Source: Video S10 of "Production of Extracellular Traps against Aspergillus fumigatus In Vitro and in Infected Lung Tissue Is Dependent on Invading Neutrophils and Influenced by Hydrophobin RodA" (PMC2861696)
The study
The authors examine how neutrophils respond to different growth forms of the fungal pathogen Aspergillus fumigatus (resting conidia, swollen conidia and hyphae), using co-cultures with isolated neutrophils and freshly cut lung slices from infected mice.

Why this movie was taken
It is an in vitro companion to the lung-slice movies of neutrophils and fungal elements. Isolated neutrophils (probably human blood neutrophils, as in the paper's other co-cultures; the caption does not say) were incubated with hyphae in a laboratory-made chamber and filmed live. Single panel: grey transmitted light with blue fluorescence overlaid. The caption gives the blue as the DNA dye Hoechst; other co-culture movies in the paper use blue calcofluor white for the fungus, and blue also lies over fungal elements here, so what it reports is not fully certain. No treatment or fungal mutant is mentioned. The printed clock runs from 100 to 250 min, about 0.5 min per frame. Scale bar 0.02 mm (20 µm).

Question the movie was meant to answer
How do neutrophils behave around hyphae of different sizes over time, and does the position of either change?

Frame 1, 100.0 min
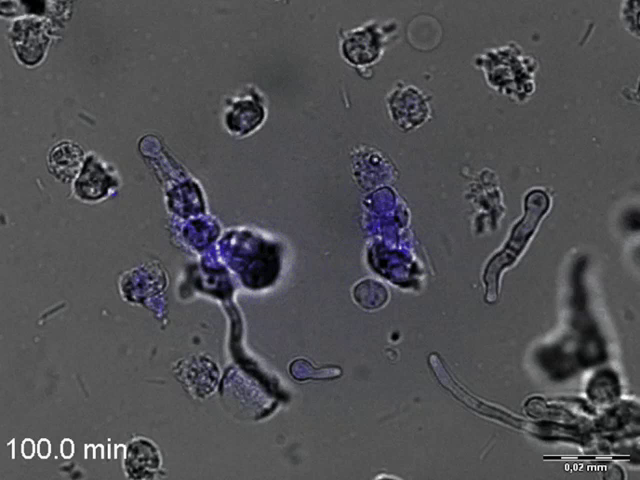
Neutrophils are facing a fungus that is outgrowing them. *Aspergillus fumigatus* conidia swell, germinate and extend hyphae from the tip. Neutrophils, known to crawl toward microbial and host signals, can engulf spores and short germlings. A long hypha is too big to swallow, so they usually attach, spread along it and release oxidants and granule proteins, and sometimes NETs (extracellular DNA carrying antimicrobial proteins). The movie asks whether fungal size decides which behaviour occurs, and whether neutrophils can move a hypha or must gather where it lies.

By 100 min the encounter is well under way. Several neutrophils, each roughly 10 µm across, are packed along the conidial half of a hypha about 70 µm long, while much of its distal half is bare. A second cell group forms an elongated row, probably around another fungal element. At the edge of view lies a third group, a tangle of neutrophils and several fungal elements, from which one long hypha projects with a bare tip. A germling about 12 µm long and a hypha about 30 µm long have no attached neutrophils, so contact is uneven so far. Many free cells are ruffled or granular; a pale, swollen cell beside the 70-µm hypha may be dying. Fluorescence is strongest in the two central clusters but also marks the germling's conidial end, so it cannot by itself identify nuclei, dead cells or NETs. One frame cannot show whether anything is moving.

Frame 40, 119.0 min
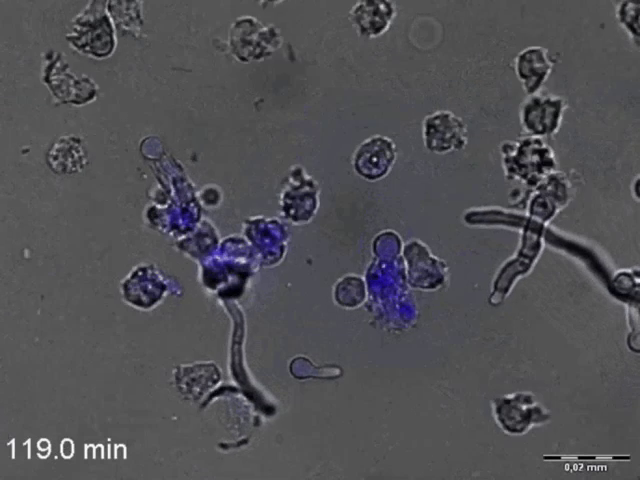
Neutrophils appear able to drag fungus even in bulk: the whole cell-laden tangle, carrying several fungal elements, shifts by about 35 µm, averaging nearly 2 µm/min. The long hypha's free tip and a conidium near its cell-covered end shift by similar distances, so tip growth cannot explain the movement. The germling stays put, and the bare 30-µm hypha the tip crosses is merely nudged, its conidial end shifting about 2 µm near 109–112 min, which argues against drift. Probably the attached cells grip the wall through adhesion receptors and pull with actomyosin as they crawl, though the cluster hides the traction.

The elongated row is now clearly a fungal element, with its conidium exposed. It slides about 10 µm, mostly after 109 min, leaving one neutrophil behind. The 70-µm hypha stays in place while its neutrophils rearrange, so length alone may matter less than attachment to the substrate and coordinated pulling.

A neutrophil now touches or overlaps the bare hypha's conidial end. My earlier "outgrowing" was premature: neither this hypha nor the germling lengthens measurably. The pale cell persists as a ghost, consistent with death.

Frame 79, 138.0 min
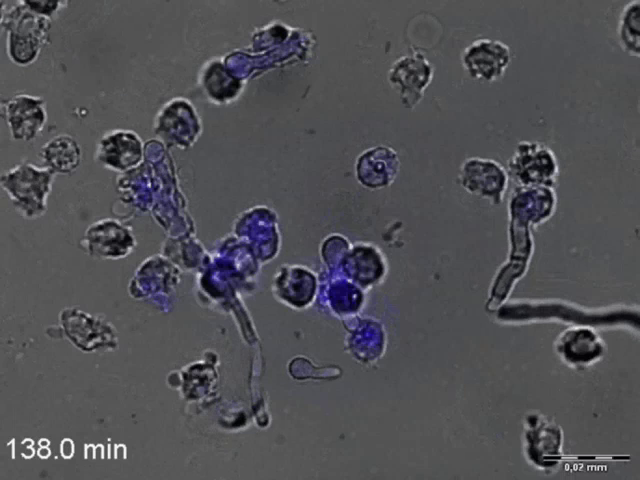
The neutrophils keep relocating some fungal elements, and small ones are moved as well as large. The cell-laden long hypha reverses: its free tip moves 20–25 µm back, roughly opposite to its earlier path, at just over 1 µm/min, as the hypha turns and its tip passes the 30-µm hypha. Its pulling end is now out of view, so continued traction is inferred, and a change in which cells pull would explain the reversal. The shorter, cell-covered element slides about 12 µm, mostly before 128 min. Another covered germ tube enters by 131.5 min and swings around, with a rounded neutrophil at its conidial end. These differing paths again argue against drift.

A neutrophil now wraps the 30-µm hypha's conidial end, strengthening the earlier suggestion of contact. That end pivots about 4 µm after 131 min while the tip barely moves, perhaps because the cell pulls or the passing hypha nudges it.

The 70-µm hypha remains nearly in place despite its many neutrophils. The ghost cell disintegrates to a remnant, as expected after lysis. The germling neither moves nor grows measurably and still has no attached neutrophil, so nearby neutrophils do not necessarily engage every element.

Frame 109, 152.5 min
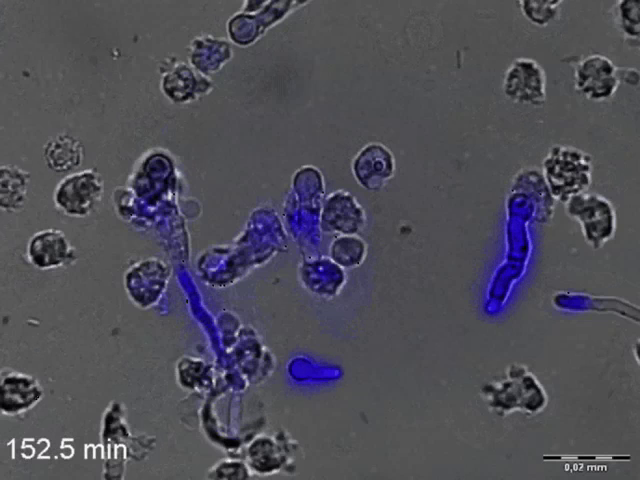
Neutrophils keep moving some fungal elements and remodel their hold on others. The short, cell-covered element slides about 15 µm, almost all after 143 min, and the long hypha's tip withdraws about 13 µm. The 70-µm hypha largely holds position, though its distal end swings about 6 µm after 145.5 min as neutrophils shift tipward. Two of its cells separate from it as a pair, so attachment is reversible.

Fungal compartments also brighten, one after another. The germling rises from about 142 min and levels off by 148.5 min; the 30-µm hypha climbs more slowly and is still rising, followed by the 70-µm hypha's middle as its neutrophils leave. Neutrophils do not brighten in parallel, and the signal fills the hyphae rather than picking out nuclei. Loss of neutrophil cover alone cannot explain this, because the 70-µm hypha's bare distal end stays dim beyond a sharp boundary. In another of the study's co-cultures, labelled with calcofluor, fungus is bright from the first frame. Hoechst entering damaged compartments one by one is therefore a better guess than wall dye, though no viability marker tests it.

A neutrophil crawls onto the germling's tip half near 145 min, overlaps it for under a minute, then crawls off. The germling neither moves nor grows measurably, so contact does not always lead to capture.

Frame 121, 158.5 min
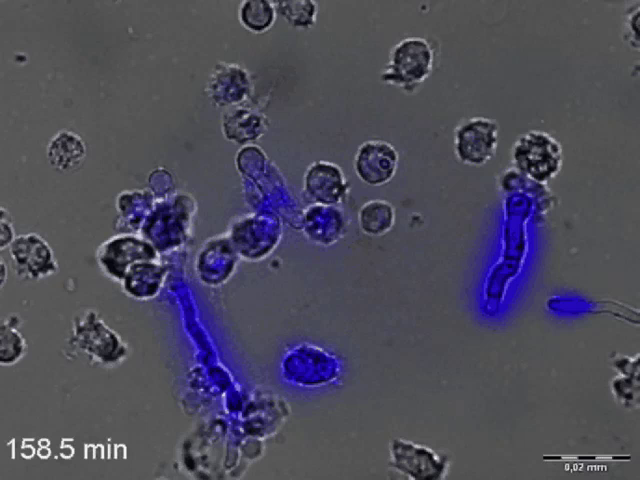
A neutrophil has finally taken on the germling, apparently by phagocytosis, which fits the idea that fungal size sets the response. The cell crawls about 35–40 µm toward it in 5 min, reaching 10 µm/min or more near the end. It meets the germling's tip by 157.5 min and covers the whole 12-µm element one minute later, giving a compact body about 13 µm long. Its direct approach suggests chemotaxis, though one track cannot prove it. Underneath, wall-recognition receptors probably trigger actin-driven membrane extension around the germling. The view from above cannot separate full engulfment from tight spreading over it. The signal persists under the cell, as expected if dye was already bound.

The longer elements still get only partial cover. More neutrophils pack against the conidial half of the 70-µm hypha, while those near its tip become lobed and fragmented-looking, possibly dying. The short, cell-covered element pivots, its conidium swinging about 13 µm.

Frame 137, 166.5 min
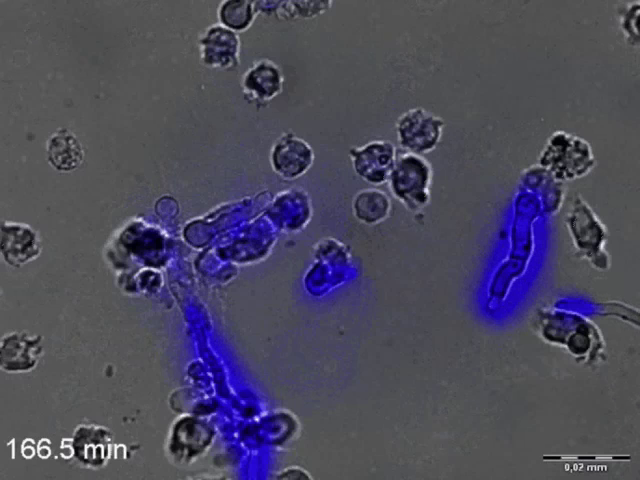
The neutrophil that covered the germling now hauls it away, so even a small element can be transported while outside the cell. It stays near its capture site until 162.5 min, then cell and germling travel about 19 µm in 4 min, nearly 5 µm/min. The germling turns, and its rounded conidial end and much of its length emerge from beneath the cell. My reading of phagocytosis was therefore too strong: this was probably tight spreading or incomplete engulfment, with adhesion strong enough to tow it.

Neutrophils also swing the short, covered element by roughly 80°, carrying its conidium about 20 µm and bringing it alongside the 70-µm hypha. That hypha is no longer fixed: its conidium advances steadily about 6 µm in the tipward direction, probably pulled by the cells at its distal end.

The 30-µm hypha barely shifts. Neutrophils arrive at its tip and then leave; another settles against the long hypha's tip without moving it appreciably. Contact alone evidently does not guarantee transport.

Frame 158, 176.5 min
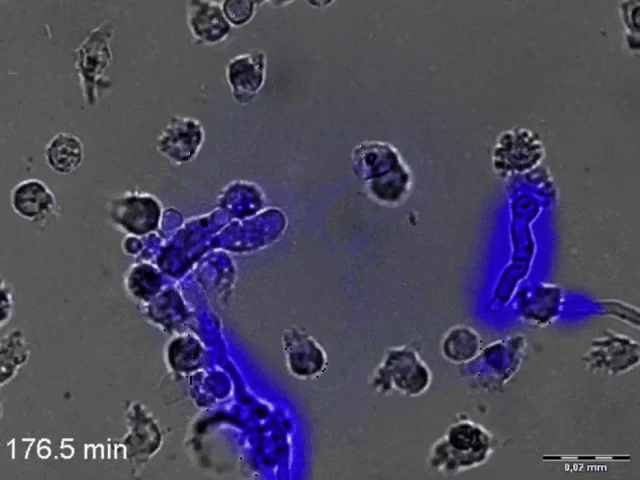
The germling's carrier turns out to be a strong hauler: the neutrophil takes its cargo about 15 µm onward by 170 min, meets a group of cells, then reverses and covers roughly 45 µm in 5 min, exceeding 10 µm/min between 171.5 and 173.5 min. A smooth, rounded cell that had barely moved travels beside it after contact, probably towed by adhesion. Reversal with cargo argues for active crawling by a repolarised cell rather than drift. One blunt end of the germling still projects from the cell's rear at 173 and 175.5 min, so engulfment remains incomplete. Its weaker signal could mean tighter wrapping, but the cell is also nearing the edge of the illuminated area.

The pair of neutrophils that left the 70-µm hypha also carries cargo: by 173 min a smooth, round end about 5 µm wide protrudes from it, probably the conidium of another small germling, now lying beside the short element.

Long elements are handled differently. Neutrophils spread down one flank of the 70-µm hypha, and its distal part swings about 5–7 µm, as uneven pulling could do. Another neutrophil squeezes between the tips of the 30-µm and cell-laden long hyphae after 173.5 min, bridging them, yet neither moves appreciably. Contact may need time, or more cells, to generate useful traction.

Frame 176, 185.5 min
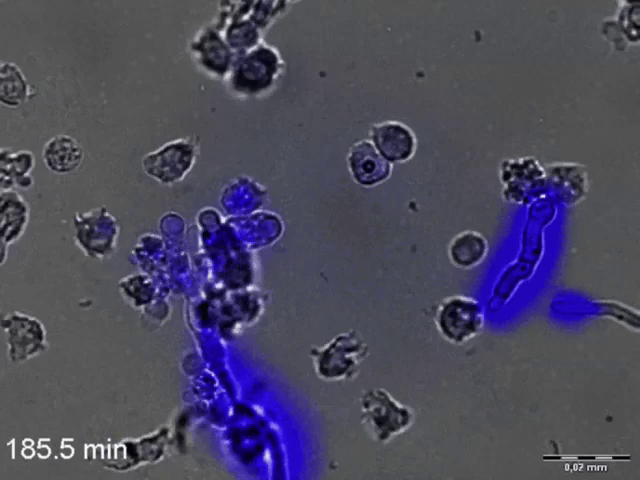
Neutrophils again turn a fungal element about one end instead of towing it whole. The short, covered element swings roughly 60° across the 70-µm hypha: its conidial end travels about 10 µm from 176.5 to 179.5 min, then only slowly, while its germ-tube tip moves just a few micrometres. Probably adhesion holds the tip while cells pull on the rest.

The 30-µm hypha pivots similarly but less. Its conidial end, held by two neutrophils, shifts about 4 µm, mostly between 179.5 and 181 min, with its tip nearly fixed. The bridging neutrophil had already detached, so these two cells are likelier drivers. Another neutrophil reaches the tip by 184 min.

The germling's carrier crawls up to the long hypha's tip with one end of its cargo still projecting at 179.5 min. It then leaves the illuminated area, so the loss of signal says nothing about engulfment. Another free neutrophil keeps a dark, round body about 6 µm wide inside its outline as it changes shape, probably an engulfed swollen conidium, which would fit full uptake of only the smallest form.

Along the 70-µm hypha, neutrophils leave one flank, and one apparently crosses over by 185.5 min, re-exposing the wall. Beside its conidium, cells break into granular, bleb-like bodies, suggesting death, though the weak signal there cannot establish NETs.

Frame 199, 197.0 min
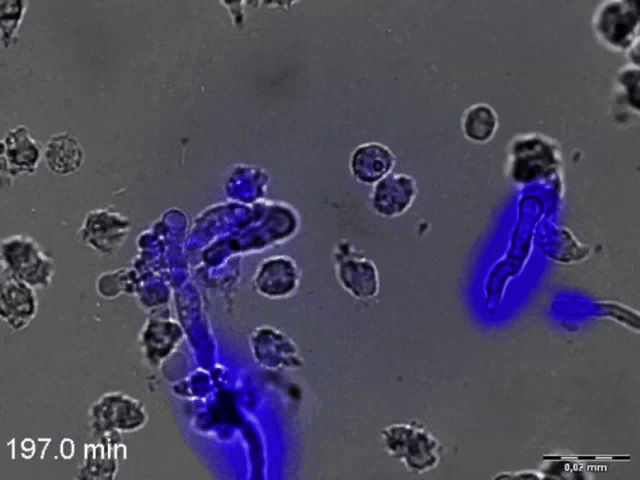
Neutrophils are releasing the 70-µm hypha while still turning the short element beside it. The short element rotates roughly 80°, mostly after 191 min, and its swinging end travels about 16 µm. Meanwhile the adjacent hypha's conidium stays put, so local pulling fits better than flow. As the short element swings out, neutrophils leave the junction: one shifts to the hypha's other flank and others sit free by 197 min, exposing wall they had covered. Their loss of contact probably reflects adhesion turnover, perhaps as pulling relaxes. After 193 min the hypha's distal part also swings about 5 µm. Bleb-like remains persist along it, consistent with continuing cell death.

The 30-µm hypha pivots again: its conidial end shifts about 3 µm, largely after 195 min, as its neutrophils regroup and a newcomer reaches its flank. The tip neutrophil had already left.

One smooth, rounded cell glides about 30 µm without obvious protrusions or fungal contact. Loosely attached cells may therefore drift, which weakens my earlier towing inference for a similar cell.

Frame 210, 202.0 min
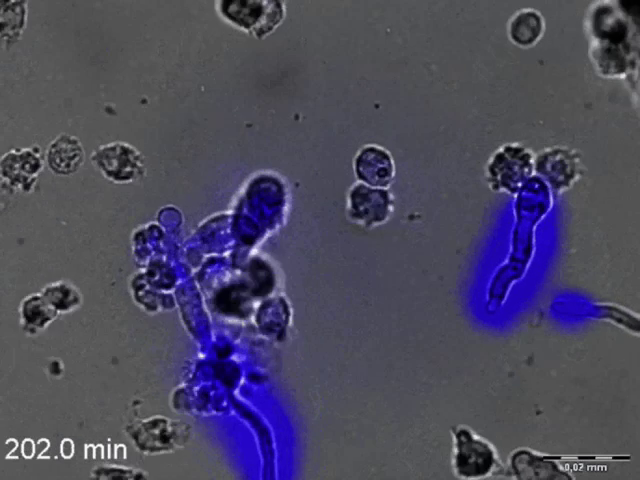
Neutrophils re-engage the paired fungal elements, so the release I described was temporary. One cell crawls about 13 µm to the short element between 197 and 198 min. Two others converge more slowly, and by 201 min they crowd the angle between that element and the 70-µm hypha. Their arrival from different directions suggests local attraction. In other work, neutrophils gathering on fungi recruit more with leukotriene B4 (PMC9576560), but fungal or dying-cell signals could also act here.

The short element turns another 35–40° while the neutrophil near its swinging conidial end merges with it, probably by spreading over the conidium. The 70-µm hypha's conidium stays put as its distal part swings about 3 µm, mostly after 200 min. Another neutrophil leaves that hypha at roughly 10 µm/min, so detachment need not mean exhaustion or death.

At the 30-µm hypha, the flank neutrophil rounds up, moves to the conidial end and appears to cap it, with two cells alongside. The hypha stays nearly fixed, so even three cells do not ensure transport.

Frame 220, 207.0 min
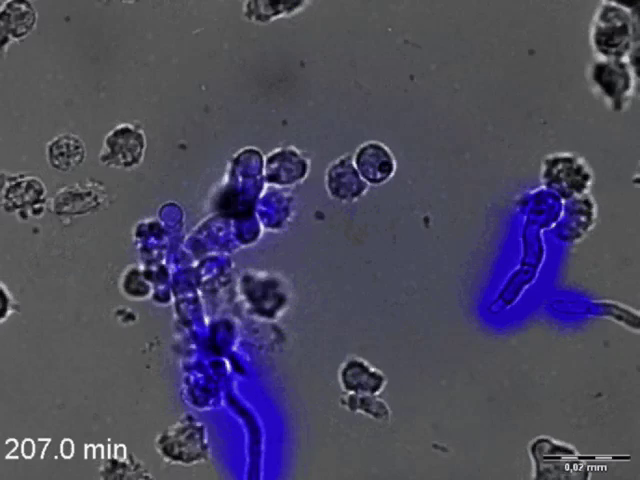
Neutrophils redistribute among contact sites faster than they move the fungus. Two that had crowded the junction pull away by 203 min. One crawls at about 10 µm/min toward the short element's far end, joining cells there by about 205.5 min, while the other turns back toward the 70-µm hypha. Such repolarisation fits competing attractants released by fungus or gathered cells, though no signal is visible. A cell also separates beside the short element's conidial end by 204.5 min, so the covering I described was partly overlap or reversible spreading. That element then hardly turns.

At the 30-µm hypha, two neutrophils shift around the conidial end, and it follows them about 3 µm, mostly after 206 min. The 70-µm hypha's distal part swings a similar distance in the opposite direction, while its conidium and the long hypha's tip stay put, which favours local pulling over drift.

Pale, thin-edged bodies now show along the 70-µm hypha, probably lysing neutrophils.

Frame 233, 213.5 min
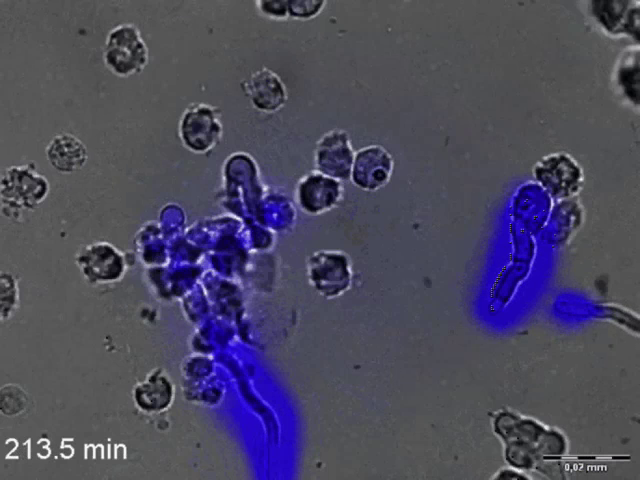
Neutrophils keep trading places on the fungus, and pulling shifts it only slightly. One crawls along the short element, caps its conidium by about 210.5 min, then spreads thinly and walks off, covering about 15 µm in 3 min. The smooth, rounded conidium it leaves bare supports reversible covering. A second neutrophil leaves the same end for a free pair nearby, so cells may be drawn to one another as well as to fungus. The element itself shifts only about 2 µm.

Other neutrophils arrive. One crawls in at about 10 µm/min and reaches the cluster near the 70-µm hypha's conidium by 209 min. Another presses about 12 µm into the junction by 211.5 min. Pale, thin-edged bodies persist beside that hypha, one fading by 213.5 min, as lysing cells might.

The hypha's distal part swings about 4 µm, mostly after 209 min, around a fixed conidium. The 30-µm hypha's conidial end shifts about 3 µm together with its two attached cells while its tip stays nearly fixed, which fits local traction.

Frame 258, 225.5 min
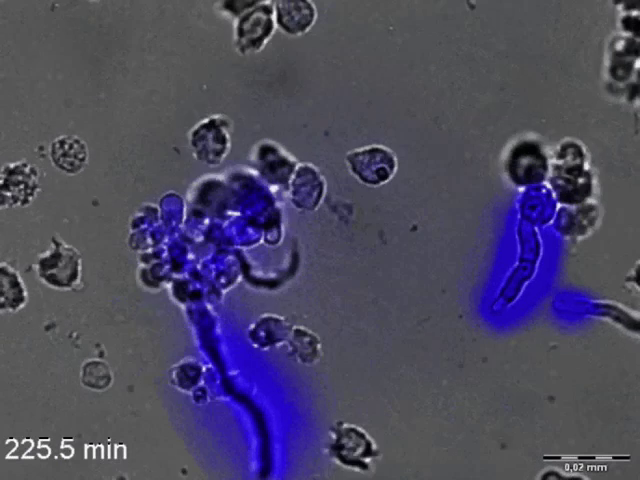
The neutrophils now seem to tip the short element out of the focal plane, so handling is not confined to swinging it sideways. Its conidium swings in over the cluster, becomes dark and blurred by 222 min, and its germ-tube tip emerges from the far side of the cluster from about 217 min. Uneven traction from cells piled at different heights could produce this. A round, signal-bearing end that appears between them is more likely the second small element that lay beside it.

A dark arc, 15–20 µm long, also comes into view by 219.5 min. It surrounds a clear, pale space next to where a smooth, pale body lay at 215 min, and resembles the rim of the ghost cell seen earlier. It is therefore more likely the edge of a ballooned, lysing neutrophil than a fungal filament.

Neutrophils bare roughly another 10 µm of the 70-µm hypha by drawing back or disintegrating. Its conidium drifts gradually by about 3 µm, so it is no longer fixed.

At the 30-µm hypha, one newcomer crawls at up to 7 µm/min, then mounts the conidial end by 225.5 min. About four cells gather there, yet the hypha barely moves: crowding alone still fails to haul it.

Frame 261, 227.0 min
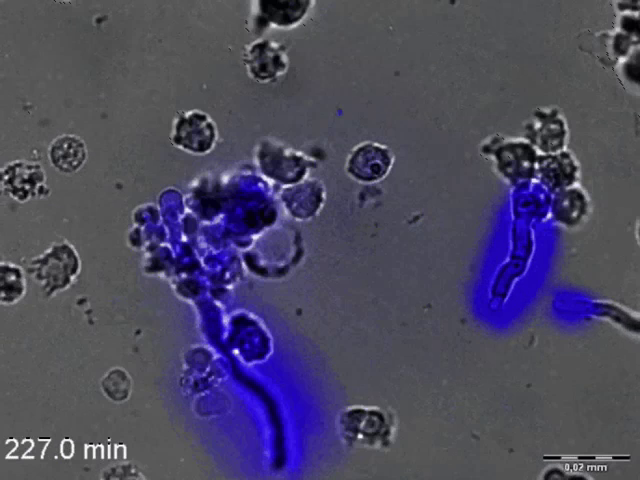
A neutrophil commits to the bared flank of the 70-µm hypha just as a cell on the opposite flank shows fresh damage, so attack and loss run side by side. The newcomer starts as two lobes joined by a narrow waist, then gathers into one compact body by 226 min, a stretched cell retracting its rear. It crawls about 5 µm, touches the hypha by 226.5 min and flattens against it within another 30 s, as receptor-driven spreading would do.

Across the hypha, the granular cell pales between 226 and 226.5 min while a thin-edged balloon about 8 µm wide appears beside it. A similar balloon had stood there from about 222 to 224.5 min and then shrunk, so the membrane swells and collapses repeatedly rather than failing in one step. That fits a dying cell losing control of its volume; it does not show a NET.

The distal hypha swings about 3–4 µm toward the newcomer's side, mostly around first contact, perhaps through pulling or release of the dying cell's hold. The four cells at the 30-µm hypha extend ruffles, yet it barely moves.

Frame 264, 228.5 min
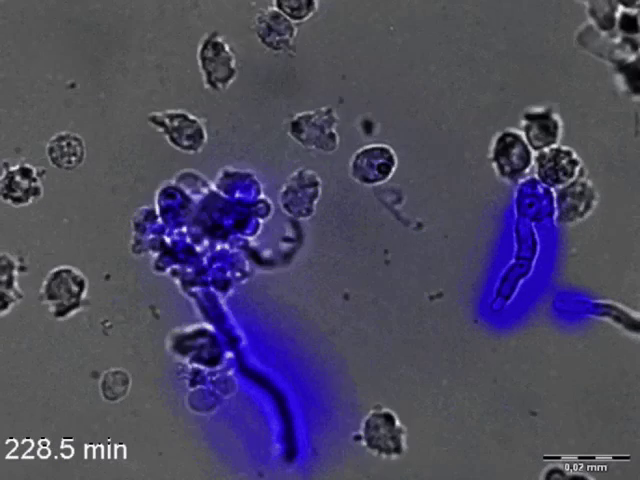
The neutrophil I described as committing to the 70-µm hypha instead climbs across it, so its flattening was probably a step in crawling rather than stable attack. It straddles the shaft at 227.5 min, is compact over it at 228 min and lies against the opposite flank by 228.5 min, covering about 11 µm in all. It stops beside the dying cell, whose pale balloons multiply, consistent with progressive membrane failure. Debris may attract it, though one crossing cannot show that.

As the cell crosses, the hypha's middle and distal part swing about 3 µm the opposite way. A cell hauling itself over the wall with actomyosin should push its support backward, so this fits traction better than passive carriage.

Another neutrophil leaves the short element's cluster at about 7 µm/min. The short element's germ-tube tip foreshortens to a small ring at the cluster's edge, as if the tube still points out of the focal plane, and dark granules appear inside the pale space bounded by the arc, as in a ballooned cell. At the 30-µm hypha, four neutrophils reshape in place and still barely move it.

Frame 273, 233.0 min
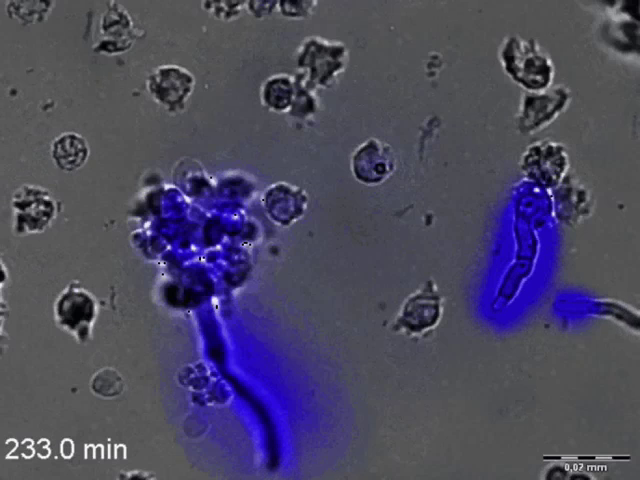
The neutrophil that crossed the 70-µm hypha does not stay with the dying cell. It stretches away into two lobes by 230 min, compacts and crawls about 13 µm along the flank to join the cluster at the conidial half by 233 min. This weakens my idea that debris attracted it; signals from clustered neutrophils or fungus may be stronger. The dying cell's vesicles persist, but its largest balloon fades to a faint ghost after 232 min, as expected when membrane integrity fails.

The dark arc closes against the cluster between 230 and 231 min and is no longer distinct by 233 min. The clear space it enclosed disappears with it, as when a ballooned, lysing cell collapses, although tilting out of focus could look similar. The 70-µm hypha's shaft and distal part swing about 4 µm toward the side where the neutrophil crawled, probably under traction.

Two of the four neutrophils at the 30-µm hypha disengage, mostly by 231 min, and the hypha stays put, showing again that contact can end without transport.

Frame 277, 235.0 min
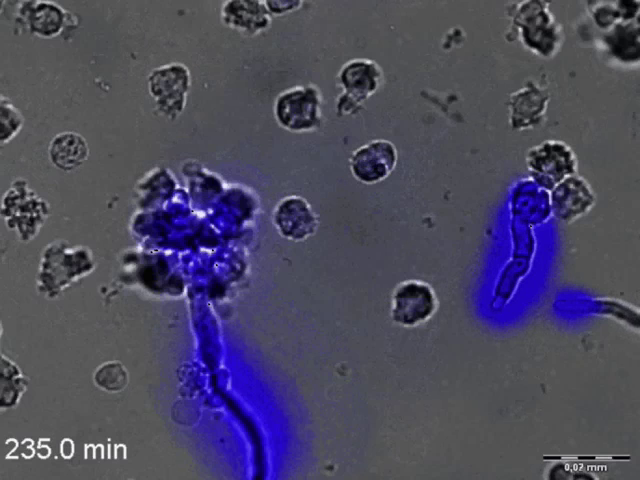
Neutrophils at the base of the cluster loosen their hold on the 70-µm hypha, which slides out a little as it swings. A dark, compact cell covers the shaft until 234 min, then bulges off sideways by 234.5 min, and several more micrometres of wall emerge. The distal shaft sweeps about 4 µm toward that side and the tip slips out of view, a shift of at least 2–3 µm. The 30-µm hypha and the long hypha's tip stay put, so local traction or released tension fits better than drift.

The shaft apparently rides over the dying cell, leaving a vesicle on its opposite flank by 234.5 min. A balloon about 7 µm wide is distinct again there, so the fading I described at 233 min may have been focus or turnover, not final collapse.

A free neutrophil alternates between stretched and rounded within 30 s with little net travel, so active protrusion need not yield directed crawling. The two cells that left the 30-µm hypha separate, while two remain at its conidial end.

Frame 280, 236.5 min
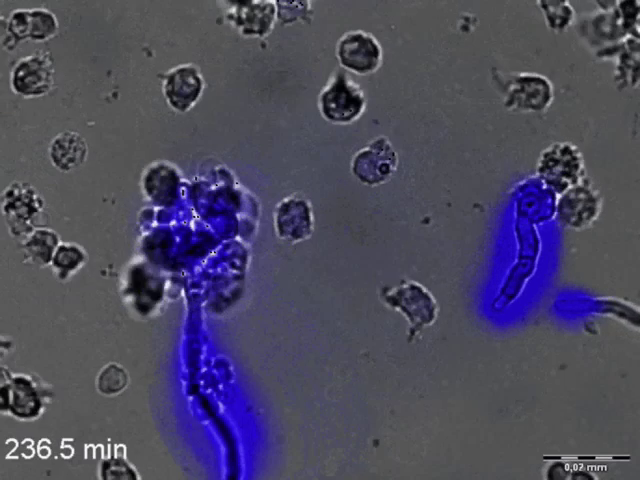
The neutrophil cluster keeps swinging the 70-µm hypha, now right across the dying cell. The distal shaft sweeps about 6 µm toward the side where a dark, rounded neutrophil bulges from the cluster's base, and its proximal part turns with it. The cell edges outward as the shaft turns, so it may be pulling on the fungus, though release of tension on the opposite side, where neighbours reshape, could contribute. The 30-µm hypha's tip and the long hypha stay put, again against drift.

The dying cell's vesicles remain roughly in place while the shaft passes, so most lie on the other flank by 236.5 min. The remains are therefore probably stuck to the substrate, offering little resistance. Pale balloons also appear at the cluster's edge, perhaps further blebbing or lysis.

Free neutrophils stay active: one rounded cell becomes crescent-shaped with spiky protrusions, and another crawls into contact with a neighbour. The two neutrophils beside the 30-µm hypha's conidial end stay but barely move it.

